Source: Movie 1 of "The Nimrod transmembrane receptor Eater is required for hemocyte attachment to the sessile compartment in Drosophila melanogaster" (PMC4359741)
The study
The authors delete eater, which encodes a transmembrane receptor of the Nimrod family expressed in hemocytes (blood cells), and test its role in phagocytosis and in where hemocytes are found in the larva: circulating, or sessile (on the inner surface of the body wall).

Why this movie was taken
It is the wild-type control for a clonal (MARCM) experiment. A heat shock in the embryo produces GFP-positive clones, here without the eater mutation; cells outside the clones are unlabelled. Single greyscale panel, GFP bright, dorsal view of a live third-instar larva glued to a cooled agarose pad. The larva can still move. The small bright spots are GFP-positive hemocytes; the method also labels some non-hemocyte somatic cells. Microscopy appears to be widefield (10× or 20× objective). The printed clock runs from 0 to 196 s over 99 frames, about 2 s per frame. Scale bar 100 µm.

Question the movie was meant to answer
How do labelled wild-type hemocytes behave over time, relative to the cuticle and surrounding tissue, in a living larva?

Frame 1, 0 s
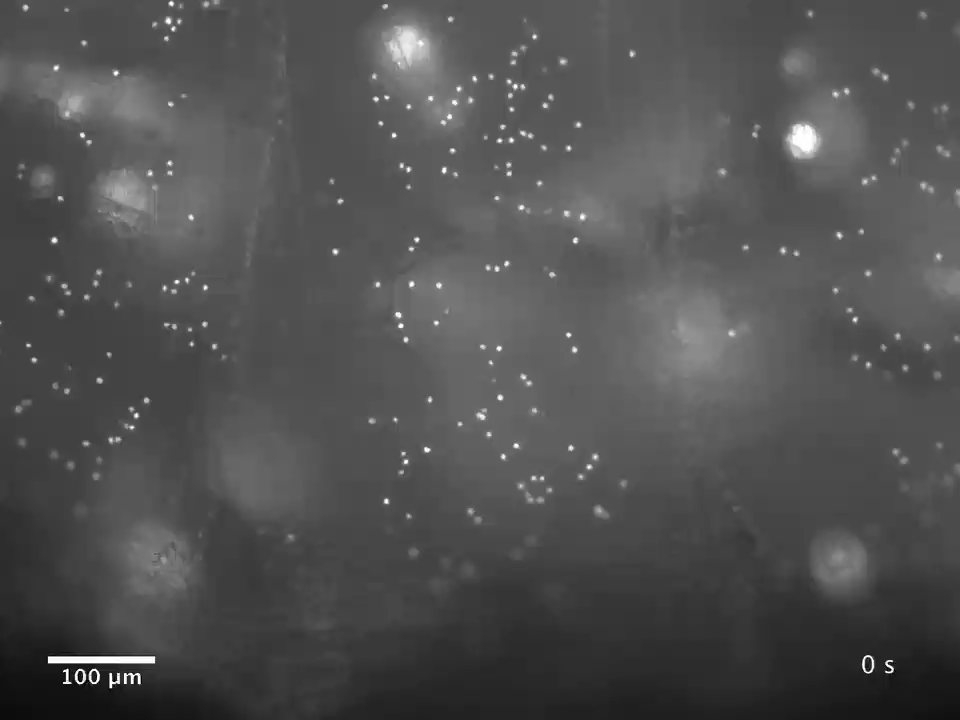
A third-instar larva's blood cells live in an open body cavity, where heart and body movements stir the hemolymph. Most hemocytes are plasmatocytes, macrophage-like cells that engulf microbes and dead cells. In other work, they divide between a circulating pool and a sessile pool held beneath the epidermis in segmentally repeated patches, and sessile cells can detach and re-enter circulation. The study asks whether Eater, a Nimrod-family phagocytic receptor, also affects this distribution. Here the GFP clones keep eater, so they set the normal baseline, and unlabelled hemocytes may fill the apparent gaps.

At the start, well over a hundred labelled hemocytes, each under about 10 µm across, lie singly, in pairs or in short rows. They concentrate in three patches roughly 400 µm apart with few cells between, as expected for segmental sessile bands. Many share a sharp focal plane and blur toward the flank, probably because they line a curving body wall. The much larger, diffuse GFP-positive bodies are probably labelled somatic cells, perhaps fat body, some lying deeper.

The pattern suggests attachment, but one frame cannot prove it. Attached hemocytes should keep their places relative to the cuticle and to each other as the larva moves, whereas circulating ones should drift independently.

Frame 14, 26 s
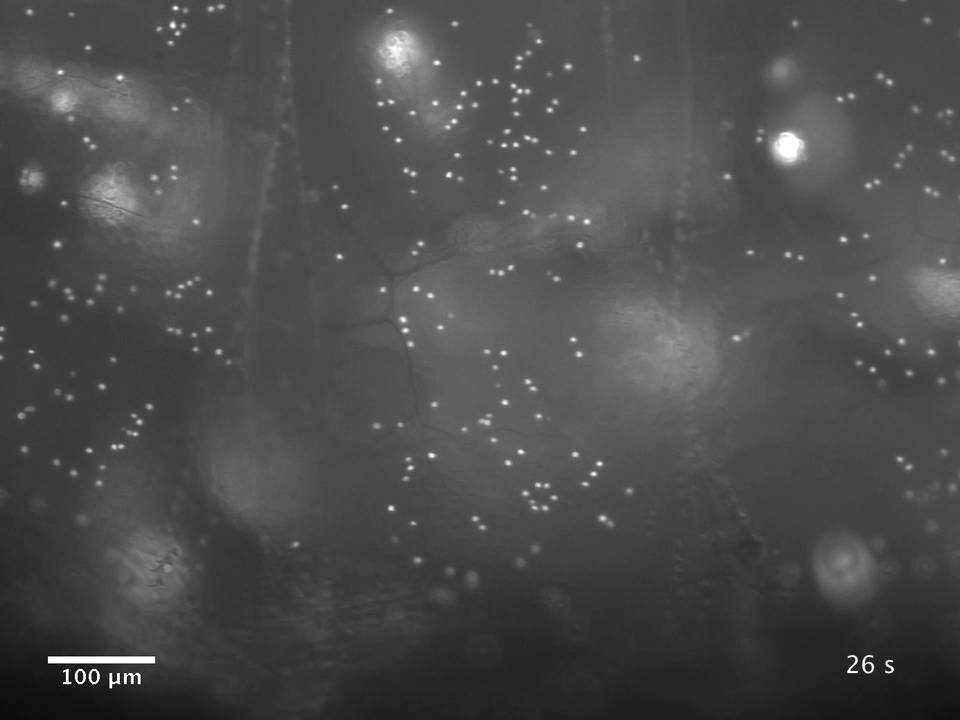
The labelled hemocytes behave as cells held on the body wall. Between 22 and 26 s, a small movement carries almost all of them a few micrometres together, keeping their pairs and rows, while several large GFP-positive bodies slide the opposite way along the body axis. The brightest body shifts nearly 20 µm relative to the hemocytes beside it. That supports these bodies lying deeper, on mobile internal tissue, probably pushed by muscle contraction and body-cavity pressure. Nearby hemocytes do not follow it, so they are neither attached to that tissue nor visibly swept by hemolymph.

Around 18 s the hemocytes blur together as cuticle relief sharpens, then refocus, which fits one thin layer just beneath the cuticle; refocusing or a movement in depth could cause this. Fine branches crossing the central patch, now sharper, are probably tracheae.

One central-patch hemocyte breaks the pattern. It keeps its place among its neighbours up to about 20 s, then lies about 12 µm away from it by 26 s. That is probably too fast for crawling, so this cell may be only loosely held and pushed by the movement beneath it. Faster-moving circulating cells could be missed.

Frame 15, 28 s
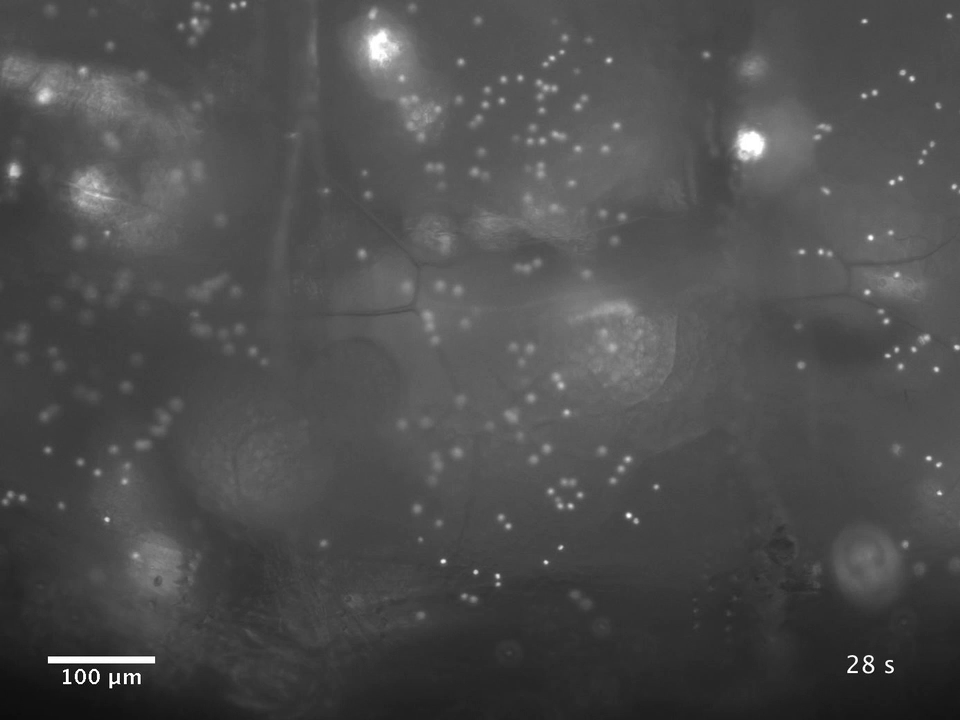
The larva's body wall is probably contracting, and the hemocytes ride along with it. In the left and central patches most cells move 20-35 µm along the body axis within 2 s, keeping their pairs and clusters. The central tracheal fork moves with them, so it probably lies close to the wall.

The large GFP-positive bodies under the central and right patches slide up to about 40 µm the other way. A small hemocyte group that lay on one side of the brightest body now lies on the other. Such sliding over internal tissue fits cells anchored to the wall.

The wall also deforms: hemocytes near the front of the right patch move 50 µm or more and close up, with a row of three shortening to about half its length. This is probably local muscle shortening or folding at a segment boundary, rather than migration. Left and central cells blur while flank cells sharpen, consistent with the wall tilting or bulging. One large body near the flank moves with the hemocytes, so not all these bodies are deep.

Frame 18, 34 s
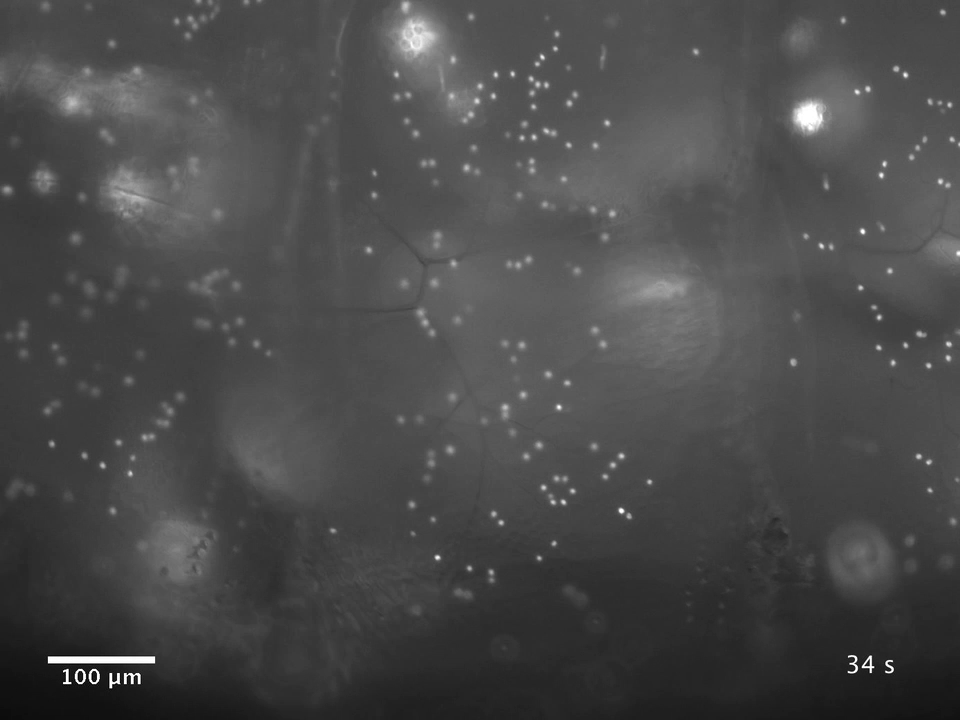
The internal organs now surge along the body axis while the hemocyte-bearing wall barely follows, probably because the larva's muscles push hemolymph and organs. Little moves until about 32 s; then within 2 s the brightest GFP-positive body slides roughly 60 µm and the large body beside the central patch about 50 µm, apparently reversing their earlier slide. Most hemocytes shift only about 5-10 µm, central and right cells mostly the opposite way, and keep their pairs and arcs. The brightest body passes beneath a trio of hemocytes, which its glare now hides, without visibly dragging nearby cells.

The tracheae separate the two layers. The central fork stays with its hemocytes and refocuses with them, so it probably lies on the wall, whereas the right fork appears to travel some 80 µm with the deeper tissue. The left and central patches draw slightly together, suggesting mild wall shortening. A few hemocytes look streaked, perhaps from motion during exposure, but none clearly detaches.

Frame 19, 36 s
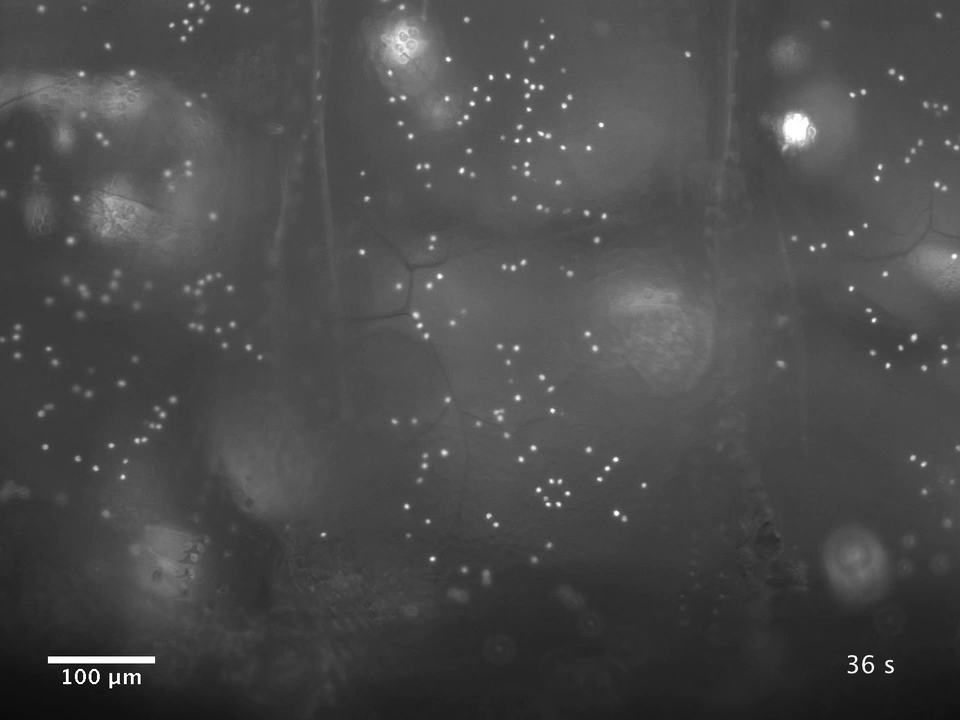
The wall and viscera now nearly settle after the surge, as if the contraction is easing. Hemocytes in all three patches shift together by only about 5-8 µm, keeping their pairs and arcs, and left and central cells sharpen as the wall returns toward focus. At the front of the right patch, cells move farther, about 12 µm, and the row of three lengthens slightly, consistent with the boundary region partly unfolding. The brightest GFP-positive body still slips roughly 12 µm past nearby hemocytes.

The central tracheal branches slide about 5-10 µm relative to adjacent hemocytes, so my earlier reading was too strong: this trachea is probably only loosely tethered to the wall, and the hemocytes are not held by it.

The streaked cells have different fates. One near the trio reappears as a round, sharp cell, so it had only been blurred. Another, near the brightest body, has no counterpart now; it may be a circulating hemocyte carried away by hemolymph, or may have left focus. I cannot show that it detached.

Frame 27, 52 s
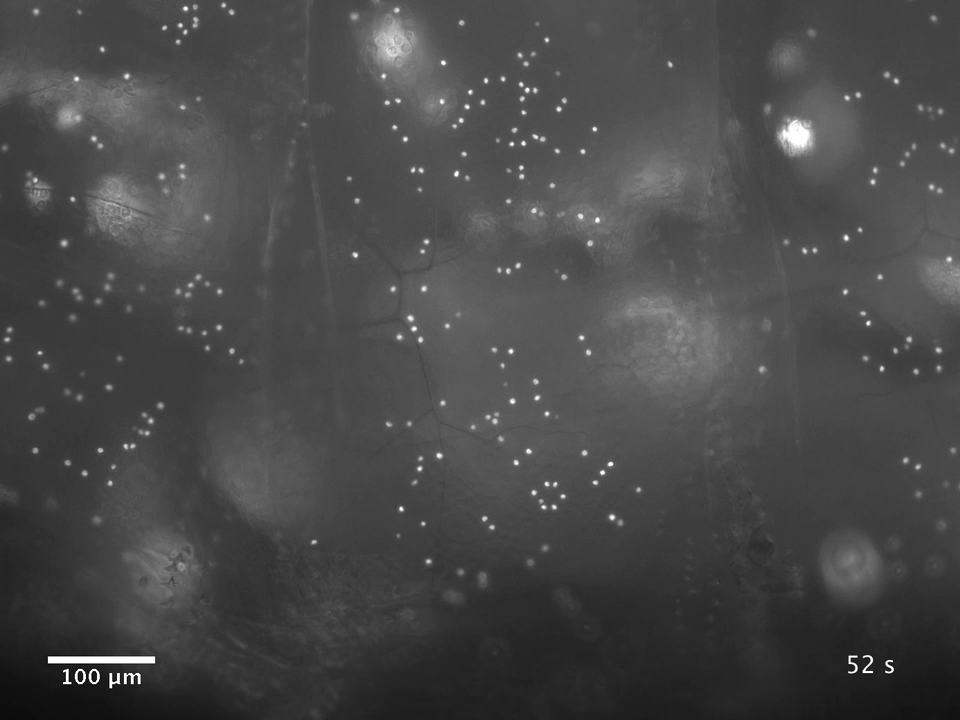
The larva's body wall is nearly at rest while the tissue beneath it pulses. Lobed GFP-positive tissue under a row of hemocytes near the presumed dorsal midline is displaced at 42 s and again at 48 s, each time returning within 2 s, and bodies in the left segment shift sideways by roughly 20 µm in step with it. At those same two moments, faint streaks about 35-45 µm long lie along the body axis among round cells in the left patch. The pulses therefore probably drive hemolymph that carries circulating hemocytes. The dorsal vessel (heart) is a likely driver and gut movement is possible; 2 s sampling is too sparse to give a true rate.

Hemocytes over this tissue hold their order and spacing. All three patches drift together by only about 5-10 µm, consistent with slight wall relaxation. The droplet-like texture of the large body beside the central patch strengthens the fat-body guess.

One hemocyte beside the central tracheal fork is not held. It streaks between fixed neighbours at 38-40 s, pauses at 44-46 s, moves about 18 µm at 48 s and about 25 µm more by 50 s, then stops by 52 s. Such bursts are probably too fast for crawling and partly match the 48 s pulse, so it is probably a loose cell pushed by flow or tissue.

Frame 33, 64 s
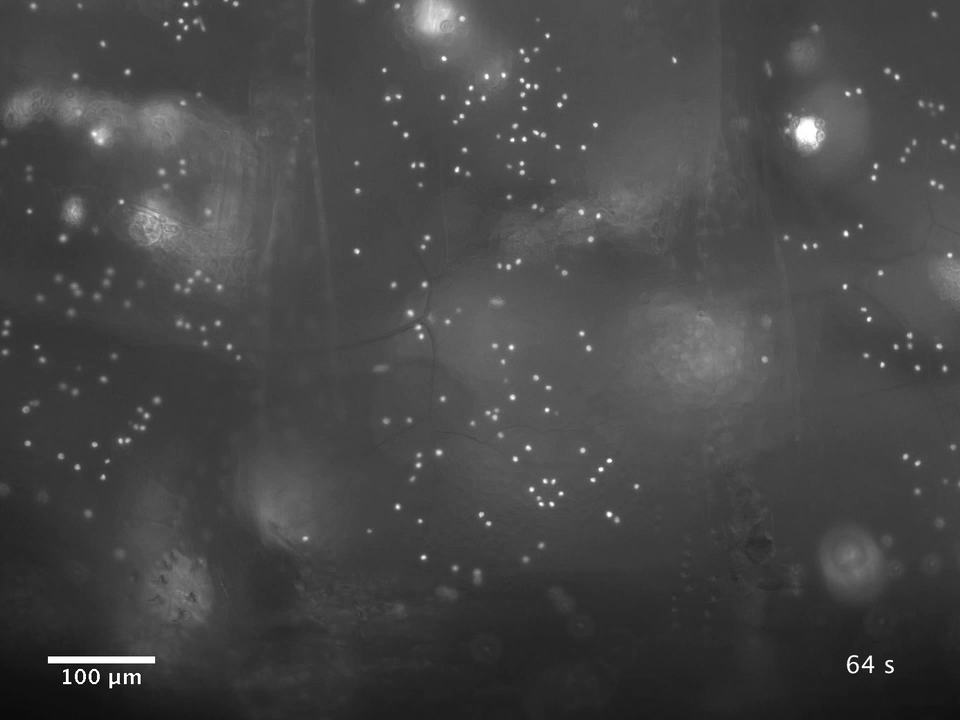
The larva now shows what are probably both hemocyte pools. From about 58 s, streaks appear again between the round, attached cells of the left patch, up to roughly 25 µm long by 62 s. They are probably circulating hemocytes carried fast enough by hemolymph to smear within one exposure. Neighbouring cells stay round and in place, which argues against whole-wall movement.

The loose hemocyte beside the central tracheal fork also moves again. It rests at 52-56 s, smears from 58 s and is carried nearly 50 µm away by 62 s. By 64 s it has come back about 35 µm in the same direction as the viscera, so at this stage moving tissue or fluid probably carries it. Its round neighbours do not follow.

The viscera rest until about 60 s, then surge along the body axis, probably with a contraction that also drives flow, although the first streaks slightly precede it. Large GFP-positive bodies in the left and central segments slide about 20-40 µm, while wall hemocytes shift only 4-9 µm. The central tracheal fork slides about 25 µm past its hemocytes, confirming that it does not hold them.

One labelled spot in line with a fine left-segment trachea appears to travel about 45 µm, so it may sit on internal tissue.

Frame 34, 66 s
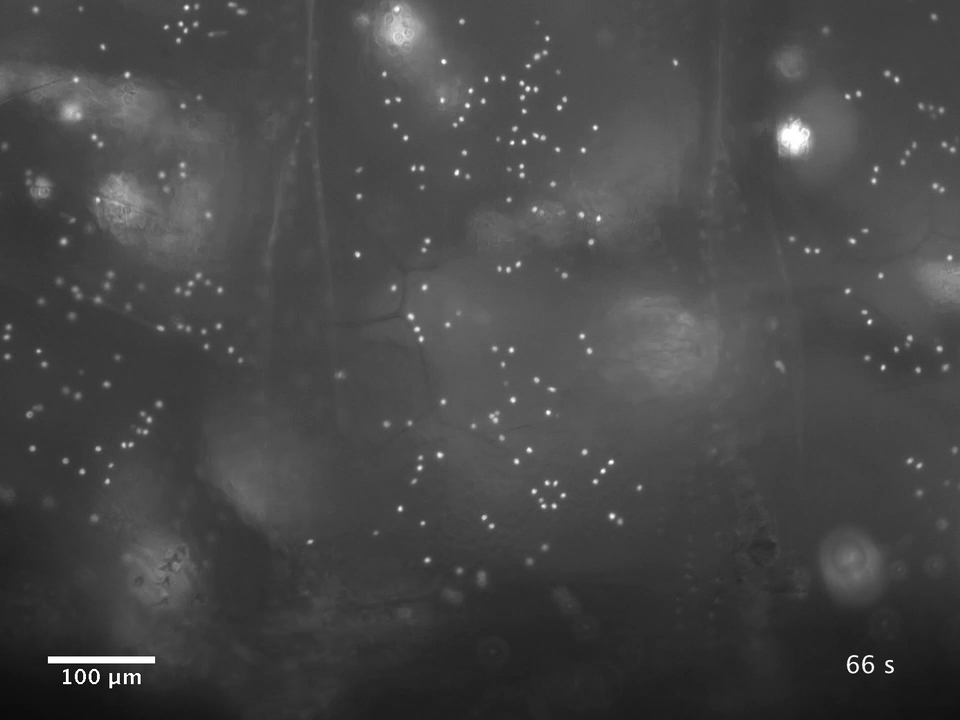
The larva's internal tissue recoils along the body axis, undoing most of the surge just before, while the wall barely moves; relaxing muscle and falling body-cavity pressure probably let the viscera slide back. Large GFP-positive bodies in the left and central segments return by about 30-40 µm, the brightest body by only about 12 µm, and the central tracheal fork by about 20 µm. Hemocytes on the wall shift only about 3-6 µm and keep their rows. A left-segment pair is especially telling: it lay over a bright body at 64 s and stays in place as that body slides roughly 35 µm from beneath it. Attachment therefore holds against shear in both directions.

The spot in line with the left trachea moves about 22 µm back with it, strengthening the idea that it sits on internal tissue.

The loose hemocyte from beside the central fork also reverses, going back about 37 µm as the viscera do. It is therefore probably carried by internal tissue or by fluid moving with it, rather than by a steady stream. A few new streaks between round cells remain candidates for circulating hemocytes.

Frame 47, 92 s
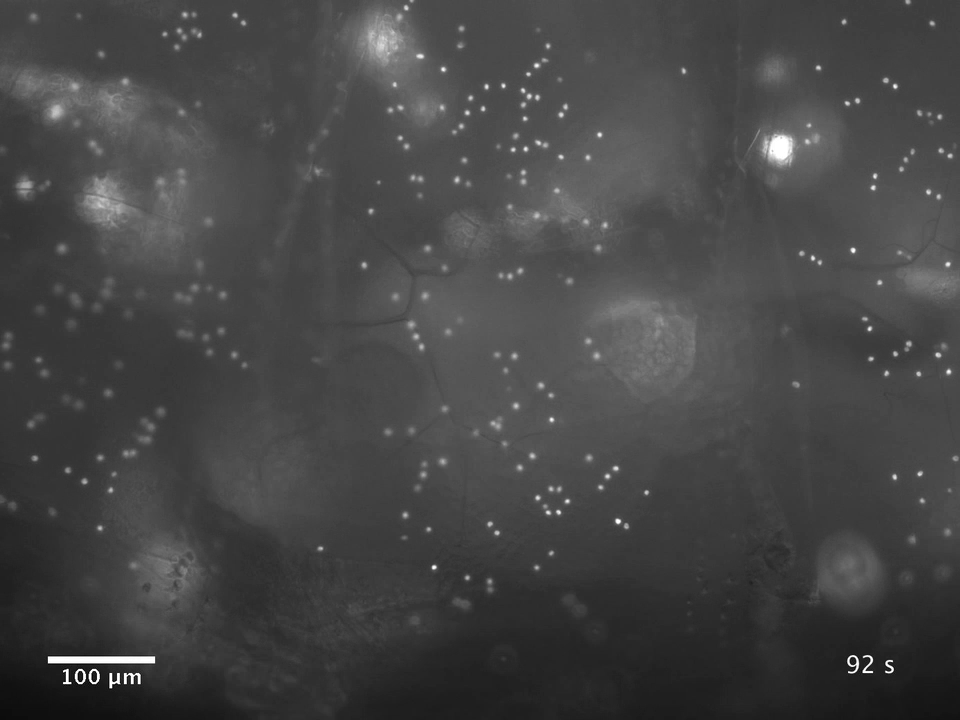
The larva calms, then contracts mildly, and although the wall hemocytes as a whole keep their places, one visibly lets go. In the right patch, two hemocytes sit side by side through 86 s. At 88 s a straight streak leads from the place of one of them to a spot about 27 µm away, where a round cell then stays beside its former partner to 92 s. The partner barely moves, so this is probably a brief detachment followed by renewed holding, and too fast for crawling. Another cell beside the right trachea drifts about 10 µm between 70 and 88 s and is smeared by 92 s. The loose cell from the central fork returns near it, rests at 80-88 s, then is displaced again by 90 s.

Viscera drift one way by 70 s, return by about 80 s and stay nearly still to 88 s. By 92 s the large GFP-positive bodies lie roughly 5-20 µm back along the body axis. At the front of the right patch, the row of three shortens at 70 s, relaxes, then shortens again; this reversible strain fits local muscle shortening near a segment boundary.

Two hemocytes beside the brightest body emerge from its glare as it slips aside, so its passage did not sweep them away. Left-patch streaks last to about 70 s. At rest, the central body resolves into a cobbled texture, consistent with lipid droplets in fat body.

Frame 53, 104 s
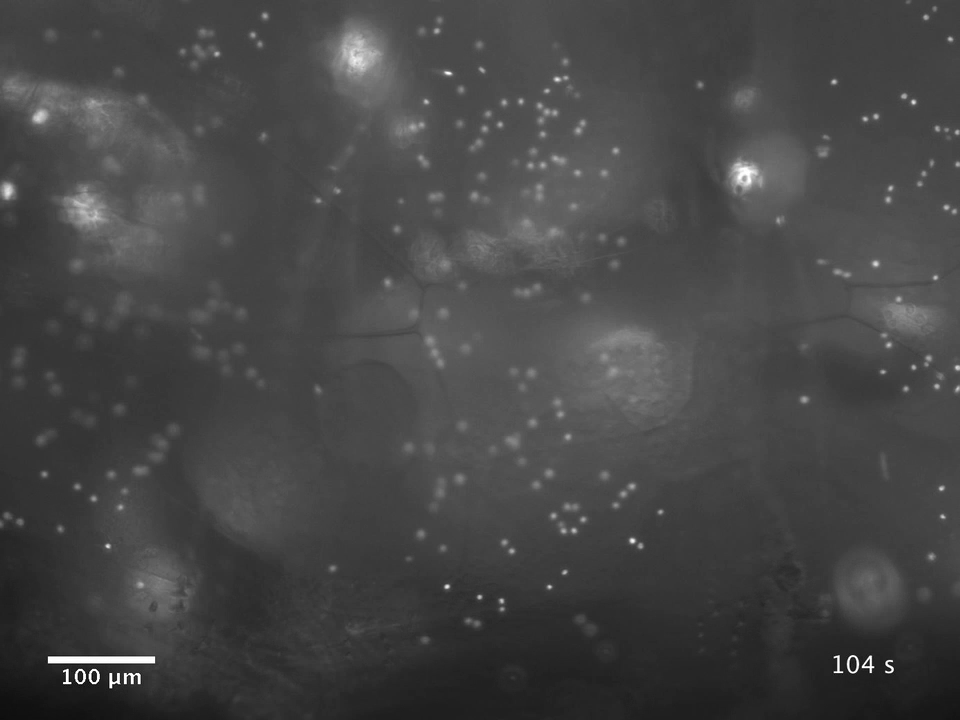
The larva rests for about 6-8 s, then probably contracts again, and its viscera surge while the wall hemocytes hold formation. Most movement comes between 102 and 104 s. All three patches shift about 15-25 µm, partly sideways, with their rows, pairs and the central ring-like cluster intact. The brightest GFP-positive body slides the opposite way along the body axis, slipping roughly 50 µm past nearby hemocytes, and the right tracheal fork appears to slip farther. Two hemocytes beside that body follow the wall and separate further from its glare. Left and central cells blur while right cells stay sharp, so the wall probably tilts or lifts unevenly.

The central tracheal fork now travels with its hemocytes to within about 5 µm, which suggests slack that lets it slide only in some contractions.

One right-patch hemocyte leaves its place even before the main movement. It is the cell that parted from its partner at 88 s: it sits still from 90 to 98 s and becomes a streak at 100 s. By 102 s a round cell lies about 60 µm away while its old neighbours have hardly moved, and at 104 s a streak lies between the two places. This is probably one weakly attached cell carried off by hemolymph, although 2 s sampling leaves its identity inferred. A cell beside the right trachea also smears at 100 s.

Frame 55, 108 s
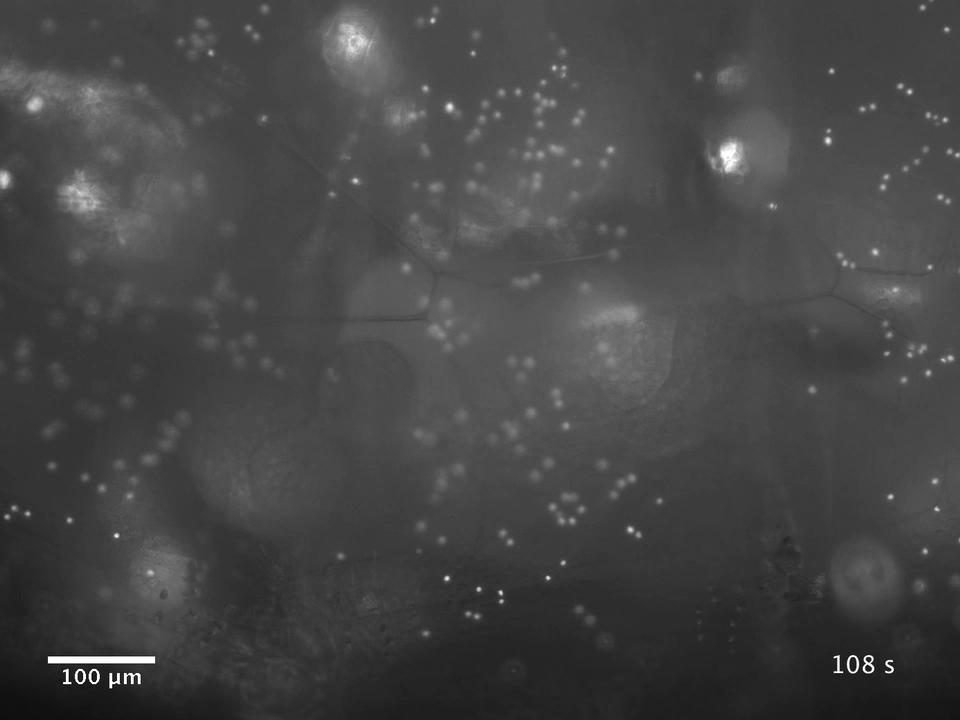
Hemolymph flow is probably carrying loose hemocytes past the attached ones as the contraction winds down. The streak seen near the right patch at 104 s is gone; a round labelled cell lies about 30 µm farther along its line at 106 s, back beside the two neighbours it left at 100 s and within about 15 µm of its former place. By 108 s it has moved only with the wall. This fits one hemocyte being carried off and caught again, but 2 s sampling leaves its identity tentative. In the central patch, a bright streaked cell seems to travel roughly 20 µm across the body axis, then another 10 µm, becoming round as it slows. Both cells travel against the wall's own shift.

Most hemocytes instead shift sideways together by about 10 µm, largely keeping their rows, while the brightest GFP-positive body still slips about 15 µm past them. The central tracheal fork slides about 10 µm again. A labelled cell beside it moves similarly, so a few hemocytes probably rest on internal tissue or trachea rather than on the wall.

